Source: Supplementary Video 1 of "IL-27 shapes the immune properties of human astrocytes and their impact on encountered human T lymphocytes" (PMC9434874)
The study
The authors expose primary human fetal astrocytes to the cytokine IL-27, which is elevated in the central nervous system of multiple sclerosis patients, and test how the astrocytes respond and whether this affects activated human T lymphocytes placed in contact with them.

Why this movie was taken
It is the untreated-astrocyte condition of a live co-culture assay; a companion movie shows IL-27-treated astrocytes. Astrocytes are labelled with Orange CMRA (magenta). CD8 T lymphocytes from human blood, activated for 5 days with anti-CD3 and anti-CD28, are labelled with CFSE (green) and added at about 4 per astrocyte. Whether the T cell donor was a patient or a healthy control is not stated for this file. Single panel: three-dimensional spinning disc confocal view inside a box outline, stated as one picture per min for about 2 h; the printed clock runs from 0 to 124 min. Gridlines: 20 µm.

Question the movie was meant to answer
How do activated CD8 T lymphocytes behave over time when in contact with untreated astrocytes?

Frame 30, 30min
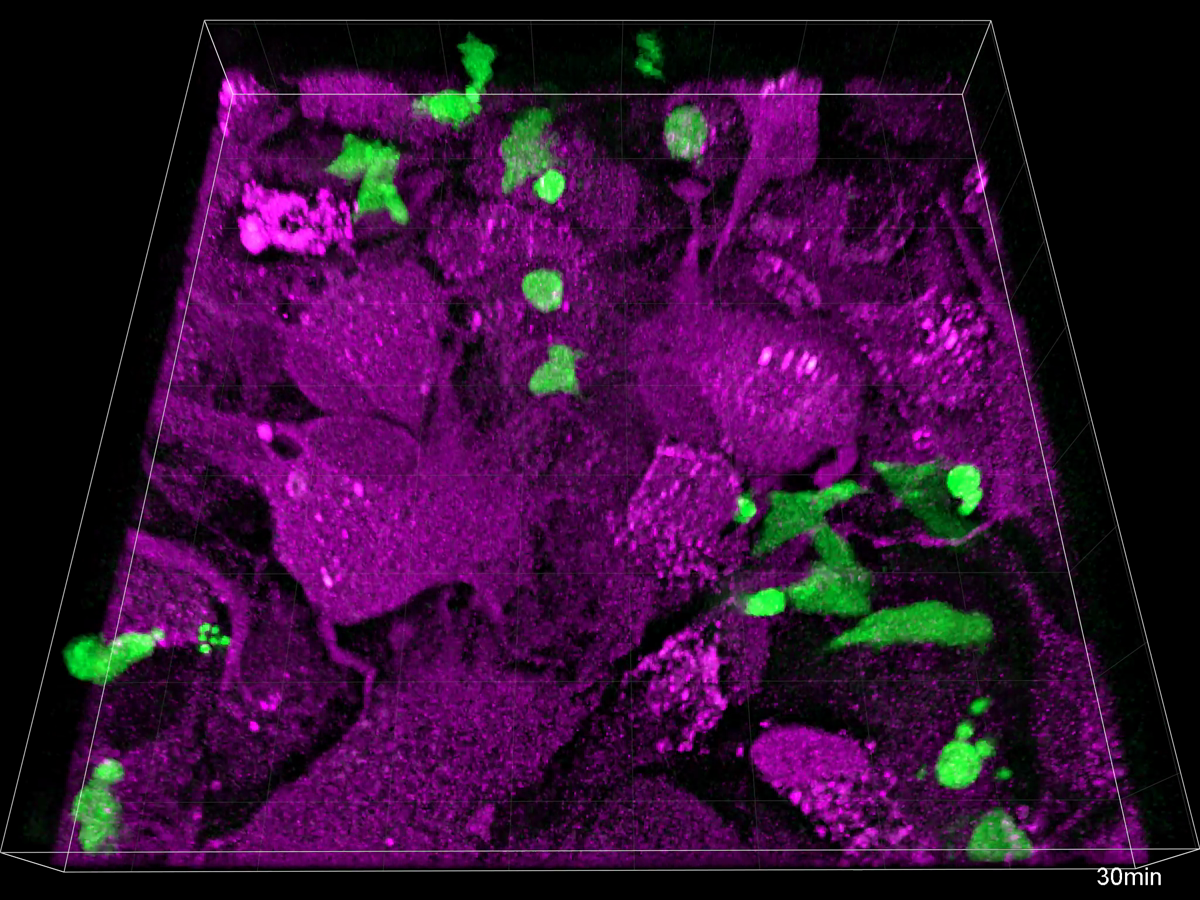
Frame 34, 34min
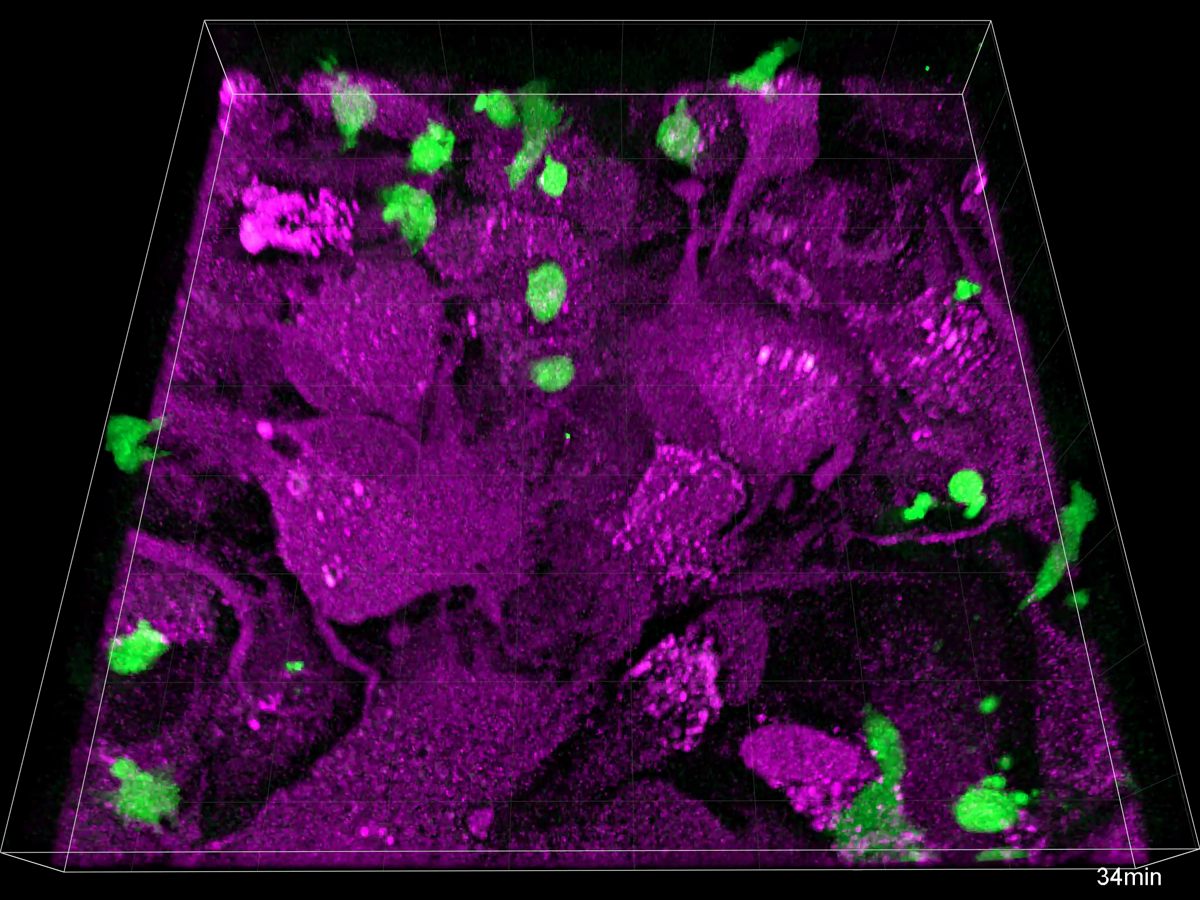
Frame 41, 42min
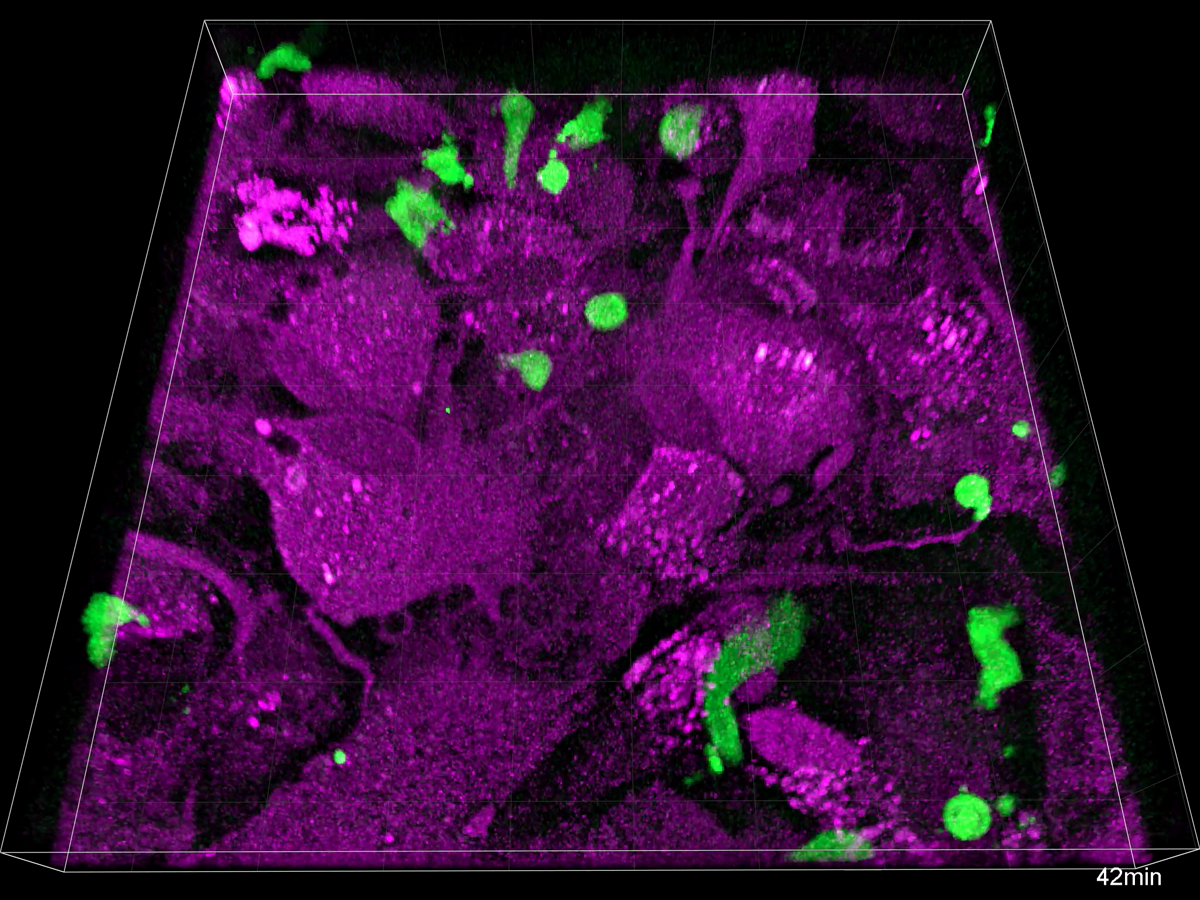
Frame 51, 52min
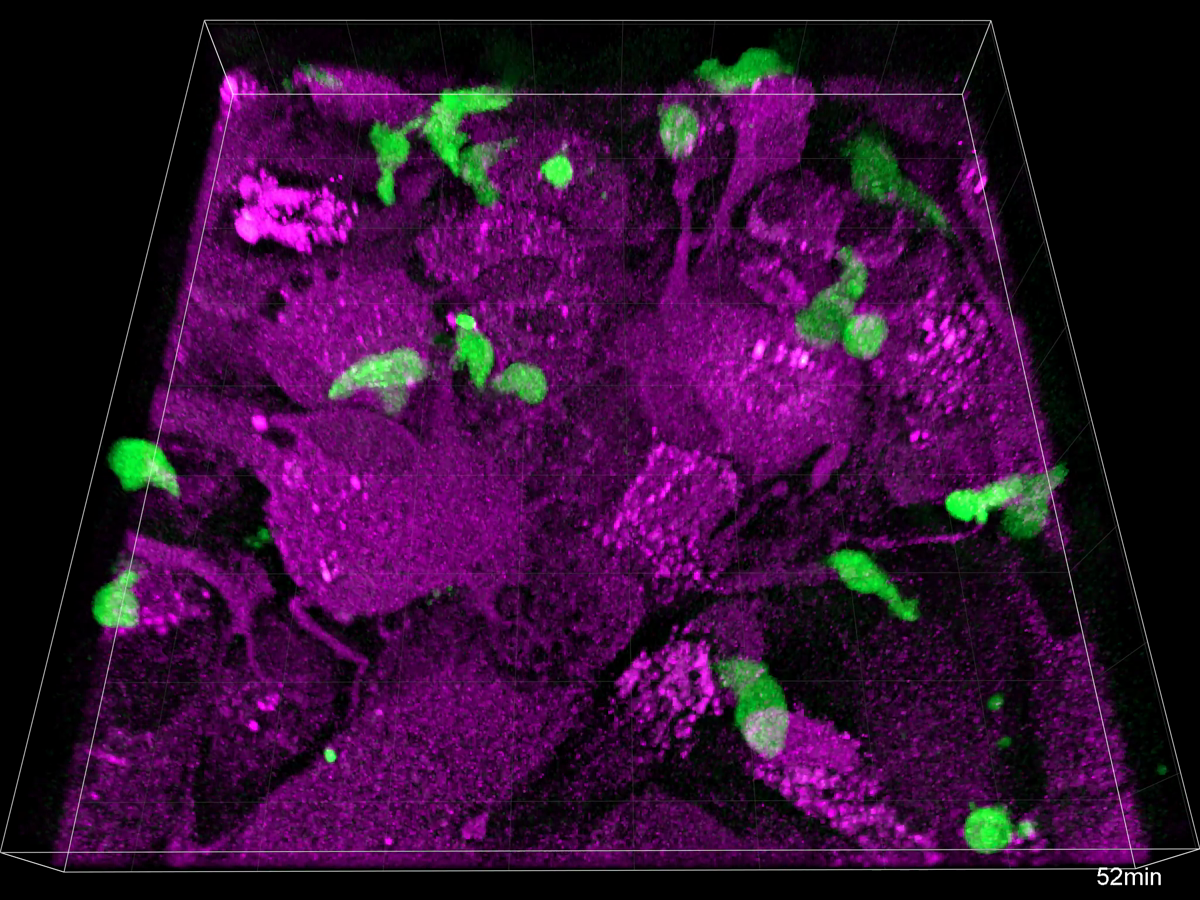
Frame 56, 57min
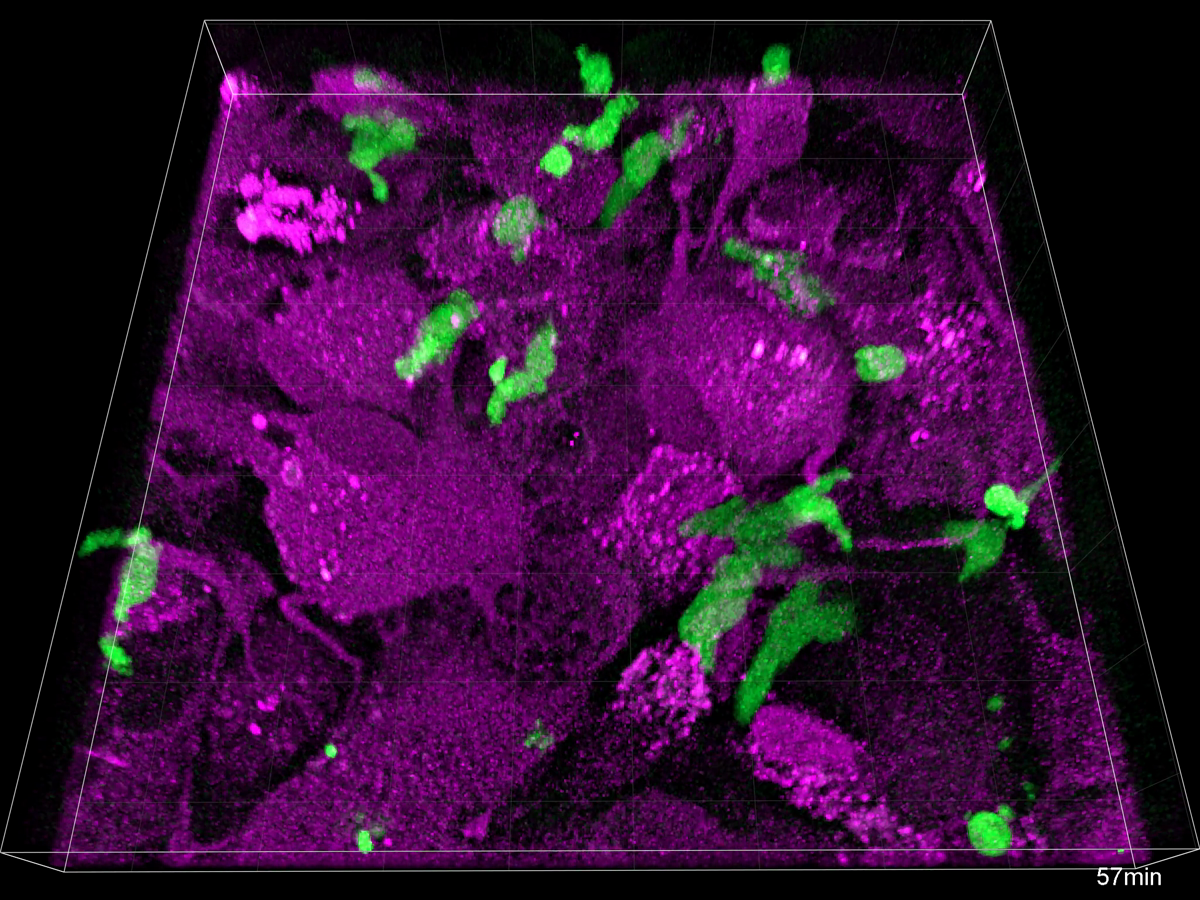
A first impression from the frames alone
Clusters of CFSE dots move together without a labelled T cell body, as if held inside unlabelled motile cells. Seen: groups of small CFSE dots leave an astrocyte beside a T cell at about 30 min and cross the neighbouring flat astrocyte up to about 42 min. Another cluster crosses the flat astrocyte at about 57-67 min while a neighbouring bead stays put. Faint dotted groups also appear in the open gap at 64 min, on the branched astrocyte at 106 min, and as an arc at its lower edge at 120 min. Established: phagocytes that eat CFSE-labelled debris show it as puncta. Inference: some dot groups may mark the vesicles of an unlabelled crawling cell (microglia or an unlabelled leukocyte). Such a cell would be an unseen third player in an astrocyte and T cell assay.

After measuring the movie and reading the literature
Moving dot clusters are probably drifting debris, re-imaged
The moving groups of green dots look like loose specks of dye-labelled material jiggling in the liquid and photographed several times as the microscope stepped through its focal planes: both groups seen to come to rest became a single dot, and nothing points to a hidden unlabelled cell.

The raw slices that would decide this are not available, and one of the two tracked groups does not fit the simplest account; both limits come first.

The reader saw groups of CFSE dots moving together without a T cell body and proposed an unlabelled cell carrying them. The dots are real. The 'held together' part is not. A cell carrying vesicles should keep roughly the same dots at bounded distances, move with some persistence, and still show several dots when it stops.

I rectified the view with the 20 um grid (residual up to 0.3 um) and followed two groups. Group A (frames 28-36) changes layout each minute, with one to six resolvable dots and steps of rms 8.7 um. Group B (57-65) behaves similarly, with steps of 7.4 um. Neither keeps a direction (mean cosine of turning 0.02 and 0.03), although with eight or nine steps that test is weak. In 2 of 2 clear arrivals in this movie, a multi-dot group ends as one dot (frames 10-13 and 36-37). The second of these becomes the 'neighbouring bead' that the reader used as an inert comparison, and it stays a single 2.2 um dot to the end. B was not seen to settle.

A particle that diffuses while the microscope steps through focus would do this. The diffusion coefficient, 0.23-0.32 um2/s, is about that calculated for a 2.2 um sphere in warm water. The group's protocol paper gives 21 slices per minute, which predicts about 1.8 um between slices; neighbouring dots lie 1.9 and 2.3 um apart. A simulated single particle matches A in 6 of 6 settings, but B is too spread in 5 of 6. B may be two particles or a clump. In the IL-27 movie similar chains are seen by eye, and a T cell has a slice-like combed edge, but the shape difference between resting and moving objects, clear in the main movie, was absent there (p=0.56), where the resting class was mostly not debris.

That the specks are debris, and that slice timing makes the dots, is inferred. Groups seen in frames 103-117 are judged by resemblance only.

The passages read, Fig. 5 and both supplementary figures do not mention the dots. The protocol paper (PMC8100528) names debris and dying cells as tracking contaminants and reports cultures largely devoid of microglia. No new biology remains: the practical lesson is that dot number in such projections is not particle number.

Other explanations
Unlabelled phagocyte with CFSE vesicles: about 2% for A, 5% for B. For: B is more spread than one free particle predicts. Against: random direction at the free-diffusion rate in both, layout redrawn every minute, single dot on arrest (2 of 2 arrivals, neither of them B), no magenta shadow seen, cultures reported largely devoid of microglia. | Real clump, or two or more debris particles, drifting in fluid: about 5% for A, 30% for B. For: B's spread; debris often clumps. Against for A: one dot on arrest. | Bleb or tether attached to a T cell: about 1%; the dots leave T cells behind. | Video compression or noise: under 1%; dots reach about 250/255 on a dark background and are followed over frames.

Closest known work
PMC8100528 (opened in part): the group's protocol paper. Same assay; 21 z slices per minute; tracker also captures debris and dead cells; dying cells 3-6% of tracks; 30-50% of tracks excluded or corrected; astrocytes largely devoid of microglia. In the passages read it does not say that one moving particle is drawn as several dots. PMC10513376 (word search of full text): motility classifier from the same group; no match for debris, artifact or z-stack. PMC13622644 (abstract only): says sequential z-stacks are susceptible to movement. PMC3419615 (abstract only): microglia contaminate astrocyte cultures. What is left as new: nothing biological; only this instance of a general stack-acquisition artefact.

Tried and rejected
First all-object comparison was contaminated by grid and box lines; replaced by a check. Gaussian fits to the stuck bead failed on saturated pixels; thresholded area used. Dot counts from raw maxima unreliable through saturation; replaced by distance-transform peaks, which merge touching dots. Automatic tracking of the stuck bead failed after frame 110; checked by eye. A search for further arrivals mostly returned broken tracks of objects already at rest, astrocyte granules, box corners and T cell parts; only two were clear. The static-versus-moving test in the IL-27 movie was negative.

